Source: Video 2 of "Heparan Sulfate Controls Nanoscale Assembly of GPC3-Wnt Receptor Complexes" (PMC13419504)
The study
GPC3 is a heparan sulfate proteoglycan held in the plasma membrane by a GPI anchor and abundant on liver cancer cells. The authors use super-resolution imaging, photobleaching and single-molecule tracking in cultured human hepatoma cells to study how GPC3 is arranged and how it behaves at the cell surface, and how this relates to Wnt3a signalling.

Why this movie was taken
It is an example of the raw data for single-molecule tracking on HepG2 cells with no GPC3 mutation or Wnt3a treatment described. GPC3 is sparsely labelled with the anti-GPC3 antibody YP7 (a Fab fragment, according to the text) carrying the far-red dye ATTO647N, so bright spots report labelled GPC3. The caption gives 200 pM label, the text 12 pM. Single panel, greyscale, one focal plane, thin inclined-beam (HILO) illumination. 20 ms per frame, 1,200 frames, about 24 s; many frames in this file appear to be duplicates. Scale bar 2 µm.

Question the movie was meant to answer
How do individual GPC3 molecules on the cell surface behave over time?

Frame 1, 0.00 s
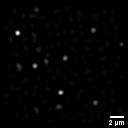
GPC3 sits on the outer face of the HepG2 plasma membrane, tethered by a GPI lipid that reaches only into the outer leaflet. Its protein core carries heparan sulfate chains that, in other work, bind Wnts and growth factors and can help present them to receptors such as Frizzled. With no transmembrane segment, GPC3 cannot grip the cortical actin directly. It should drift laterally in the lipid unless partner proteins, matrix, membrane nanodomains or endocytic sites hold it. The tracking will test how much each molecule roams, pauses or stays confined.

At this moment only a small, sparse fraction of GPC3 is reported: roughly a dozen clear YP7-ATTO647N spots lie mostly microns apart, so the dark membrane between them probably holds plentiful unlabelled GPC3. The spots' width is set by optics, not protein size. The compact, brightest ones could be GPC3 held nearly still during the exposure, or several labelled copies together. Dimmer, elongated ones could be GPC3 moving within 20 ms, two close neighbours, or molecules slightly out of focus. Fab stuck to the glass or in endosomes would also look like spots. One frame cannot separate these; displacement and stepwise dye loss over time can.

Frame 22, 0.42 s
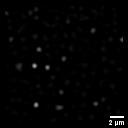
GPC3 is already showing two kinds of behaviour on the same membrane. Three compact spots stay within about 0.1 µm of where they started, so these molecules are held, perhaps by binding partners, matrix or an endocytic site; Fab stuck to the glass would look the same. Others roam: one beside a held neighbour ends about 0.9 µm away, with most of that covered in the first 0.2 s, and one near the lower edge wanders about 0.7 µm. The first molecule's net path corresponds to roughly 0.4 µm²/s, but its frame-to-frame steps give only about 0.1 µm²/s. In other cells, mobile GPI-anchored proteins show medians of 0.37–0.90 µm²/s (PMC5691105), so this GPC3 may be slow, and its run outward may be partly chance.

The brightest spot vanishes within 80 ms, most likely by bleaching or blinking. One held spot dims abruptly near 0.40 s without moving away, which suggests loss of one of several dyes, though these could sit on a single Fab.

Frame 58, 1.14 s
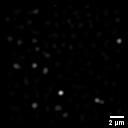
GPC3 now separates into a graded range of mobilities, from held to slowly wandering. The most striking site, in the lower middle, recovers in place from its sudden dimming. It stays low for only about 0.15 s, regains its former brightness by 0.66 s and exceeds it by 1.02 s, without moving more than about 0.1 µm. No other labelled molecule is seen walking in, so a dye blinking off and on, or the site leaving and re-entering the thin light sheet, fits better than permanent dye loss or GPC3 gathering on a platform.

The roamer beside the held neighbour ends only about 0.5 µm from its 0.42 s position after 0.7 s, yet its individual steps are as large as before. It is turning back rather than slowing down, as expected inside a loose corral, though chance remains possible.

Toward the lower right, two GPC3 spots close from about 1.2 to 0.7 µm apart without lasting merger, which ordinary diffusion could produce. The left-hand elongated spot keeps its long axis from 0.66 to 1.02 s, fitting two neighbours or an elongated confinement zone better than blur from one random step. A bright spot at upper right is lost after 0.54 s, probably bleached.

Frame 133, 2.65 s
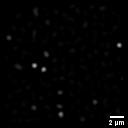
Most GPC3 molecules that remain bright enough to follow are now restrained, moving only within small patches of membrane. The former roamer stays within about 0.7 µm for 1.5 s, no farther than it went in its first 0.4 s, yet its frame-to-frame steps shrink little. That points to a mobile molecule inside a loose corral rather than one bound tightly. Fast GPC3 blurs and escapes detection, however, so survivors overstate how much is held.

At the right margin, one GPC3 shifts about 0.8 µm between 1.14 and 1.40 s, then stays within roughly 0.5 µm. Its positions lie almost on one line, possibly a membrane ridge or chance.

The lower-middle site peaks near 1.5 s, then falls to about a quarter of its brightness by 1.64 s. A dim spot remains in place, fitting loss of most of several dyes or a shift in height rather than departure of the whole complex. The lower-right pair becomes one dimmer spot, so bleaching or loss of one explains it better than lasting dimerization.

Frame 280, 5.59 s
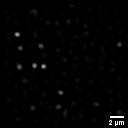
GPC3 mobility is switching over time, and the switches go both ways. A dim molecule above the held neighbour drifts about 1 µm, mostly between 3.3 and 3.8 s, then stays within roughly 0.5 µm, probably transiently trapped. A second dim spot stays near its starting point, so its exact path is uncertain. A compact GPC3 near the lower edge stays put until about 3.6 s, then shifts some 0.6 µm while dimming and stretching, as expected if it loosens, though dye loss or defocus could contribute.

The former roamer still lingers, within about 0.75 µm. The right-margin GPC3 spans about 0.9 µm along one axis and only about 0.2 µm across it, favouring a membrane ridge or elongated corral over chance.

At upper left, a bright spot seen at 4.61 s is absent at 5.09 s and back within 0.1 µm at 5.59 s, most simply a blinking dye on held GPC3 or Fab. The lower-middle site flickers in place but never regains its level before 1.5 s, consistent with lasting loss of most of its dyes.

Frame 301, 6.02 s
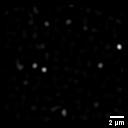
GPC3 at the lower-middle site, held within about 0.1 µm until now, disappears just before 6.02 s. Its signal shifts by roughly 0.3 µm in the last 0.1 s and then goes out in one step, so bleaching is likeliest, though loosening just before the loss is possible.

Most other GPC3 stays local over this 0.43 s. The former roamer creeps about 0.5 µm away from its held neighbour, mostly after 5.65 s. The neighbour barely shifts, so stage drift cannot explain it. The roamer may be leaking from its trap, or exploring a loose one. The right-margin GPC3 ranges about 0.65 µm along its usual axis but under 0.2 µm across it, further supporting a narrow corral or membrane ridge. It also brightens by 5.81 s, perhaps rising within the light sheet or blurring less.

At upper left, the bright spot disappears between 5.73 and 5.81 s without drifting first; a weaker one at 5.93 s lies about 0.5 µm away, so it could be another GPC3. Another site, toward the top, flashes at 5.65 s and reappears nearby, showing that dark intervals need not mean GPC3 has left.

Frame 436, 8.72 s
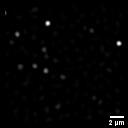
The surviving GPC3 molecules remain corralled rather than escaping. The former roamer ranges over about 1 µm in 2.7 s, swinging back toward its held neighbour by 8.26 s and then out again by 8.72 s. My "leaking from its trap" reading is therefore weakened, and a loose confinement zone fits better. It is dim for much of the time from 7.0 s, so part of its path is less certain. The neighbour stays within about 0.1 µm, so it may be bound to something fixed, though glass-stuck Fab remains possible.

The right-margin GPC3 moves back and forth over about 0.5 µm from 6.46 to 8.26 s, then another 0.3 µm along its usual axis, always within about 0.2 µm across it. Repeated reversals fit diffusion inside a narrow lane.

At upper left, a spot seen at 7.82 s is absent at 8.26 s and back in the same place at 8.72 s, as expected of blinking on held GPC3 or Fab. The upper-centre GPC3 flares several times while shuttling about 0.6 µm along a straight line, with under 0.1 µm of sideways scatter. No labelled partner is seen arriving, so dye fluctuation or a height change is as plausible as clustering.

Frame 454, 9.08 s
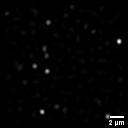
GPC3 at the held sites stays put while other labelled molecules come into and drop out of view. The former roamer stays within about 0.2 µm for the whole 0.36 s, so it is pausing within its loose zone. The right-margin GPC3 keeps ranging about 0.5 µm along its usual axis and under 0.1 µm across it, in line with a narrow corral or ridge.

Near the lower edge, a faint spot is followed by a brighter one about 1 µm away at 9.02 s, which brightens in place by 9.08 s. This may be a fast, blurred GPC3 stopping, but fresh Fab binding or a dye switching on is equally plausible. Just beside it, one elongated spot resolves by 8.84 s into two, which remain about 1 µm apart, suggesting two molecules rather than a stable dimer.

The upper-left spot brightens, then disappears between 8.78 and 8.84 s without drifting, again favouring dye loss over escape. The upper-centre GPC3 loses its brightness by 8.96 s, which weakens lasting clustering there.

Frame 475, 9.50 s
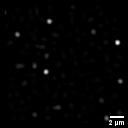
GPC3 continues to be held at several sites, while labelled molecules switch in and out of view around them. At upper left, a bright spot appears in one step by 9.14 s and then stays within about 0.1 µm, so this is more likely dye recovery or Fab binding on a held molecule than a roamer drifting in. The spot beside the scale bar is missing from 9.14 to 9.36 s, then returns about 0.2 µm away, again as expected of blinking.

The right-margin GPC3 steps about 0.25 µm sideways between about 9.18 and 9.30 s and stays there, while its held neighbours elsewhere do not shift. Its narrow lane can therefore be crossed, or the structure beneath it moved locally.

The bright lower-edge spot vanishes by 9.22 s without drifting, so any stop was brief, or its dye went dark. Its two neighbours, about 1.1 µm apart, later leave one dim, variably elongated spot. They may have met, but loss of one signal is as plausible, so this is not evidence of dimerization.

The left-hand elongated signal now turns from round to diagonal to crosswise, weakening my earlier idea of an elongated confinement zone there; motion within a small patch, or two moving neighbours, fits better.

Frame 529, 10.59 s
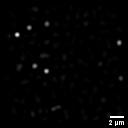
Close encounters between GPC3 molecules are proving brief rather than producing lasting pairs. The dim signal near the lower edge is round at 9.86 and 10.05 s, then opens by 10.41 s into two lobes almost 1 µm apart, still linked at 10.59 s. One molecule at the rates seen here would cover only about 0.2 µm in a 20 ms exposure, so two neighbours are more likely; my earlier alternative, that one signal had been lost, is weakened. Above the former roamer, a dim GPC3 moves about 0.7 µm to a second dim site by 10.2 s, and the two blur into a streak before separating.

The former roamer (within about 0.3 µm) and its neighbour (within 0.1 µm) remain held. The upper-centre GPC3 first drifts one way along its straight line, then runs about 0.7 µm back by 10.59 s, staying within about 0.15 µm of the line. It is shuttling in a narrow lane rather than being released.

A second spot appears at upper left by 10.55 s and moves about 0.5 µm in the next 40 ms, so it is probably a fast GPC3 or loose Fab rather than dye recovery on a held molecule.

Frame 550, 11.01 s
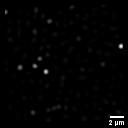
GPC3 in the upper centre runs about 0.5 µm back along the line it had just travelled, reversing its last excursion with little sideways motion. Shuttling in a narrow lane, such as a ridge, a filopodium or an actin-bounded strip, fits this better than escape. The right-margin GPC3 sits still until about 10.79 s, then shifts some 0.6 µm along its usual axis and about 0.25 µm across it by 11.01 s, so it has changed lane as well as position. The former roamer and its neighbour barely move, so stage drift cannot explain either shift.

The brightest upper-left GPC3 creeps about 0.25 µm after 10.8 s while staying bright, then is gone between 10.95 and 10.99 s. Abrupt bleaching or blinking fits better than gradual withdrawal from the light sheet. The second spot beside it jumps another 0.9 µm by 10.63 s and is then lost. If it was one molecule, it moved at roughly 3 µm²/s, so fast GPC3 or loose Fab can cross the field almost unseen.

The left-hand signal keeps changing orientation, then becomes compact, supporting motion within a small patch. The outer lower-edge lobe moves from about 0.9 to 1.3 µm from its partner, so they are not a bound pair.

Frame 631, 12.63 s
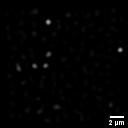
GPC3 at the former roamer's site has started moving again, showing that a pause of seconds is reversible. It stays put until 11.55 s, shifts about 0.75 µm toward its held neighbour by 12.09 s, pauses, then swings back about 0.4 µm. The pair never merges, and the neighbour stays within 0.1 µm, so this is a loosely confined molecule exploring its zone, not binding its neighbour.

Near the lower edge, one GPC3 leaves its companion behind. It moves outward from about 1.3 to 2.1 µm away by 11.7 s, lingers there until about 12.1 s, then fades. Such a one-way path is consistent with slow diffusion through open membrane, and it rules out a stable pair.

The held neighbour flares at 11.27 s and is back to its usual brightness within 0.05 s. No approach is seen, so dye recovery or a height change is likelier than a visit. The right-margin GPC3 shifts about 0.5 µm along its usual axis, then slows again. The upper-centre molecule keeps shuttling over about 0.7 µm along its straight line, with sideways scatter under 0.1 µm, so its lane still holds it.

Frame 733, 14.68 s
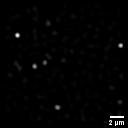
GPC3 still splits between molecules that shuttle inside small zones and at least one that wanders. The right-margin GPC3 travels about 0.7 µm along its usual axis by 13.65 s, is back near its old position, dimmer, at 14.34 s, and is out again by 14.68 s. It passes through intermediate positions in successive exposures, so one molecule shuttling in a corral fits better than two alternately blinking ones. The former roamer twice swings out about 0.5 µm, reaching nearly the same point at 13.99 and 14.68 s, so its confinement persists.

By contrast, a dim GPC3 at lower right advances about 1.3 µm over 2 s, if one molecule, consistent with slow diffusion through more permissive membrane.

The lower-edge patch more than doubles its brightness within about 0.1 s, near 14.58 s. No labelled partner is seen arriving, so a dye recovering or Fab binding on GPC3 already there is likely. At upper left, a bright spot appears by 13.99 s, intensifies by 14.34 s and moves under 0.2 µm, with the same explanations open. The left-hand signal turns compact, then reopens into two lobes about 1 µm apart, favouring neighbours over one molecule.

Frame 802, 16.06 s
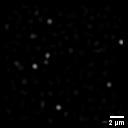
GPC3 keeps exploring small zones, and the right-margin molecule goes on shuttling. It moves about 0.4 µm by 14.92 s, returns by 15.60 s, and is back out by 16.06 s, ranging about 0.6 µm along its usual axis but only about 0.1 µm across it. The image border lies about 0.3 µm beyond it, but it stays in view throughout, so a narrow corral or ridge still fits.

The former roamer swings about 0.5 µm back and forth while its neighbour stays put. A dim site above it, nearly 1 µm away, flashes for under 0.1 s near 16.04 s. The roamer is seen separately during the flash, so the two have probably not swapped identities.

The lower-edge patch stays bright throughout, and its signal moves only a few tenths of a micron. The newly visible dye therefore sits on GPC3 held within that patch.

At lower right, a dim GPC3 shifts about 0.5 µm, then reappears, with gaps, within about 0.15 µm and is brighter by 16.06 s. That fits a wanderer being captured, since slower motion blurs less, though dye recovery could also brighten it.

The brightest upper-left GPC3 is gone by 14.72 s without a visible departure, most simply bleaching or blinking.

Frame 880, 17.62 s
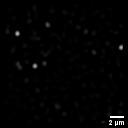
GPC3 in the right-margin corral travels along it in steps. It shifts about 0.45 µm along its usual axis by 16.84 s, pauses and brightens until 17.36 s, then moves another 0.3 µm, with almost no sideways motion. This fits slow stations within a narrow corral or ridge, though ordinary diffusion in a lane could also pause by chance.

The former roamer ranges over about 1 µm, closing from about 2.0 to 1.3 µm from its held neighbour between 16.8 and 17.4 s. It dims near 17.36 s but remains visible, so the neighbour's brightening then is not a visit. The GPC3 above it becomes a dim streak near 17.1 s, suggesting faster motion or several neighbours. The upper-centre molecule moves about 0.6 µm along its straight line after 17.10 s.

The lower-edge patch drops in one step between 16.44 and 16.48 s to the dim level it had before it brightened. One recovered or added dye has probably gone dark while the older GPC3 signal stays held.

The lower-right GPC3 brightens in place, vanishes by 16.58 s and flashes once more near 16.76 s, so this is blinking or brief stops, and lasting capture is unproven. A new upper-left spot probably reflects dye recovery or Fab binding.

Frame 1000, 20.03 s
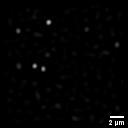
GPC3 at the former roamer's site makes its closest approach yet to its held neighbour, then leaves again without binding. The gap closes from about 1.4 to 0.5 µm by 18.65 s, and for about 0.6 s the roamer stays within 0.8 µm, passing from one side of the neighbour to the other. The two are about 1.3 µm apart by 20.03 s. At times the peaks blend optically, so identities could be exchanged, but the neighbour is back at its old position each time they separate. This looks like a passing encounter inside a loose zone. Both fluctuate in brightness while close, with no consistent dimming.

The right-margin GPC3 moves about 0.6 µm along its usual axis and returns by 19.63 s, then shifts roughly 0.5 µm sideways while dimming. If this is the same molecule, this is its largest sideways step, after smaller ones near 9.2 and 10.9 s, so its narrow corral is leaky.

Two upper-left GPC3 sites fade and rebrighten while creeping under 0.5 µm, so much of their brightness change is reversible, as with dye fluctuations or movement within the light sheet, not permanent bleaching.

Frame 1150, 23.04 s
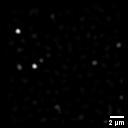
GPC3 stays trapped at several sites, but rarely for good. The former roamer drifts in back-and-forth steps beside its held neighbour, staying 1.0 to 1.5 µm away and covering about 1.1 µm. If it has been one molecule throughout, free diffusion at its step rate of about 0.1 µm²/s would probably have carried it about 3 µm by now, yet it has kept within about 1.3 by 1.7 µm, so loose, shifting confinement fits best. The neighbour moves only about 0.1 µm.

The right-margin GPC3 is still visible but now ranges about 1 µm sideways and 0.6 µm along its former axis. If it is the same molecule, its narrow lane no longer holds it, though it has not gone far.

The topmost GPC3, the upper-centre molecule, goes dark at 20.41 s, then a spot appears at 20.81 s about 0.8 µm away on the same straight line and holds still for much of a second. One molecule moving along its lane while unseen is likelier than an unrelated arrival.

At upper left, the dim GPC3 brightens severalfold at about 22.9 s without moving far, fitting dye recovery. At lower right, a site brightens and dims within about 0.25 µm, fitting blinking or height changes on held GPC3. No lasting pair forms.

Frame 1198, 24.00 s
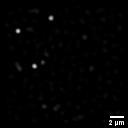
GPC3 closes the recording with the same mix of held, loosely confined and flickering molecules. The former roamer moves within about 0.5 µm and stays about 1 µm or more from its neighbour, which moves under 0.1 µm while its brightness fluctuates without release.

The right-margin GPC3 creeps about 0.5 µm, then brightens from about 23.5 s as it nearly stops, and is gone by 23.78 s; bleaching or blinking is likelier than sudden escape. The topmost GPC3 moves within about 0.6 µm, still along its straight line, so its lane has outlasted the recent shift. The upper-left GPC3 remains bright in place. At centre right, a spot flashes several times between about 23.4 and 23.8 s within roughly 0.3 µm, as expected of a blinking dye or a molecule pausing in one patch. The left-hand signal stretches into a diagonal streak, as expected of close neighbours or local motion.

Across 24 s, GPC3 appears mostly confined in reversible, leaky zones, some of them narrow lanes, with no clear lasting pairing. What holds it, and how much fast GPC3 escaped detection, remain unresolved.

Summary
GPC3 is tethered to the outer membrane leaflet by a GPI lipid, so it should diffuse sideways unless partners, matrix or membrane structure restrain it. Sparse Fab labelling showed GPC3 ranging from fixed to wandering. One compact spot stayed within about 0.1 µm for all 24 s. Its neighbour, the roamer, went about 0.9 µm by 0.42 s, then kept stepping at about 0.1 µm²/s without leaving a zone of about 1.3 by 1.7 µm. It passed within about 0.5 µm of the fixed spot at 18.6–19.3 s and left again, though blended peaks leave identities slightly uncertain there. The right-margin GPC3 moved mainly along one axis, with sideways steps near 9.2 and 10.9 s and a larger one near 20 s, and was lost by 23.78 s. The topmost GPC3 shuttled along one straight line. Other GPC3 wandered, as near the lower edge between 10.4 and 12.1 s and at lower right before 14.68 s. Several sites switched off and on in place, notably at upper left, so disappearance often meant blinking or a height change rather than departure. Close signals repeatedly separated, and I saw no clear lasting pair.

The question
Individual GPC3 spots show mixed mobility: some are immobile, some keep stepping inside zones of roughly 0.5–1.7 µm, and some wander by 1–2 µm. The roamer's steps did not shrink lastingly while its range stayed limited, which suggests leaky corrals more than tight binding. The movie answers partly. The fixed spot and its moving neighbour at 0.00, 5.59, 10.59, 16.06 and 24.00 s show that mobility differs, and rule out stage drift as the main cause. Reversible pausing rests on 9.50–12.63 s. The movie does not prove that each spot is one molecule, what holds it, or what fraction is confined: fast GPC3 blurs (one candidate crossed over 1 µm in 80 ms near 10.6 s), blinking breaks tracks, and timing here is limited to about 40 ms. Immobile Fab may be stuck to glass; in the companion Hep3B movie one fixed spot lies off the cell, although spots are far denser on it. Brief pairing is not excluded, since GPI-anchored proteins elsewhere form homodimers lasting about 0.2 s (PMC5691105) and most GPC3 here is probably unlabelled. It cannot test Wnt3a or mutation effects.

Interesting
1. Labelled GPC3 recurs at the same places. The left-hand, lower-edge and upper-left sites are occupied, within about 0.5 µm, at 0.00, 5.59, 10.59 and 24.00 s. The upper-left site lit up seven times before 15 s from nearly one point, and the lower-edge patch gained and lost a bright signal in single steps (14.58 and 16.46 s). Blinking on held GPC3 is simplest; patches that retain several GPC3 molecules are possible. Confidence is high for recurrence, low for cause. Two-colour Fabs, a non-binding Fab and clathrin or caveolin markers would test this.

2. The right-margin GPC3 covers up to about 0.9 µm along one axis within a few seconds, usually with under 0.1 µm of sideways scatter, but it hops sideways at least three times and ranges more widely after 20 s. A membrane ridge, filopodium or actin-bounded lane could do this. The image border lies close to it from 11 to 20 s, but it stays in view. Confidence is moderate for the anisotropy, low for cause. Track GPC3 alongside membrane and actin labels, then perturb actin.

3. The topmost GPC3 keeps to one straight line about 1.8 µm long from 6 to 24 s, with only about 0.06 µm of sideways scatter. It reverses many times, and its one large shift, 0.8 µm between 20.41 and 20.81 s, lies on the same line. This is a second lane-like track, and the reversals argue for diffusion along a narrow structure rather than steady transport. Confidence is moderate for the line, low for its cause. Longer tracks with membrane and actin labels would help.

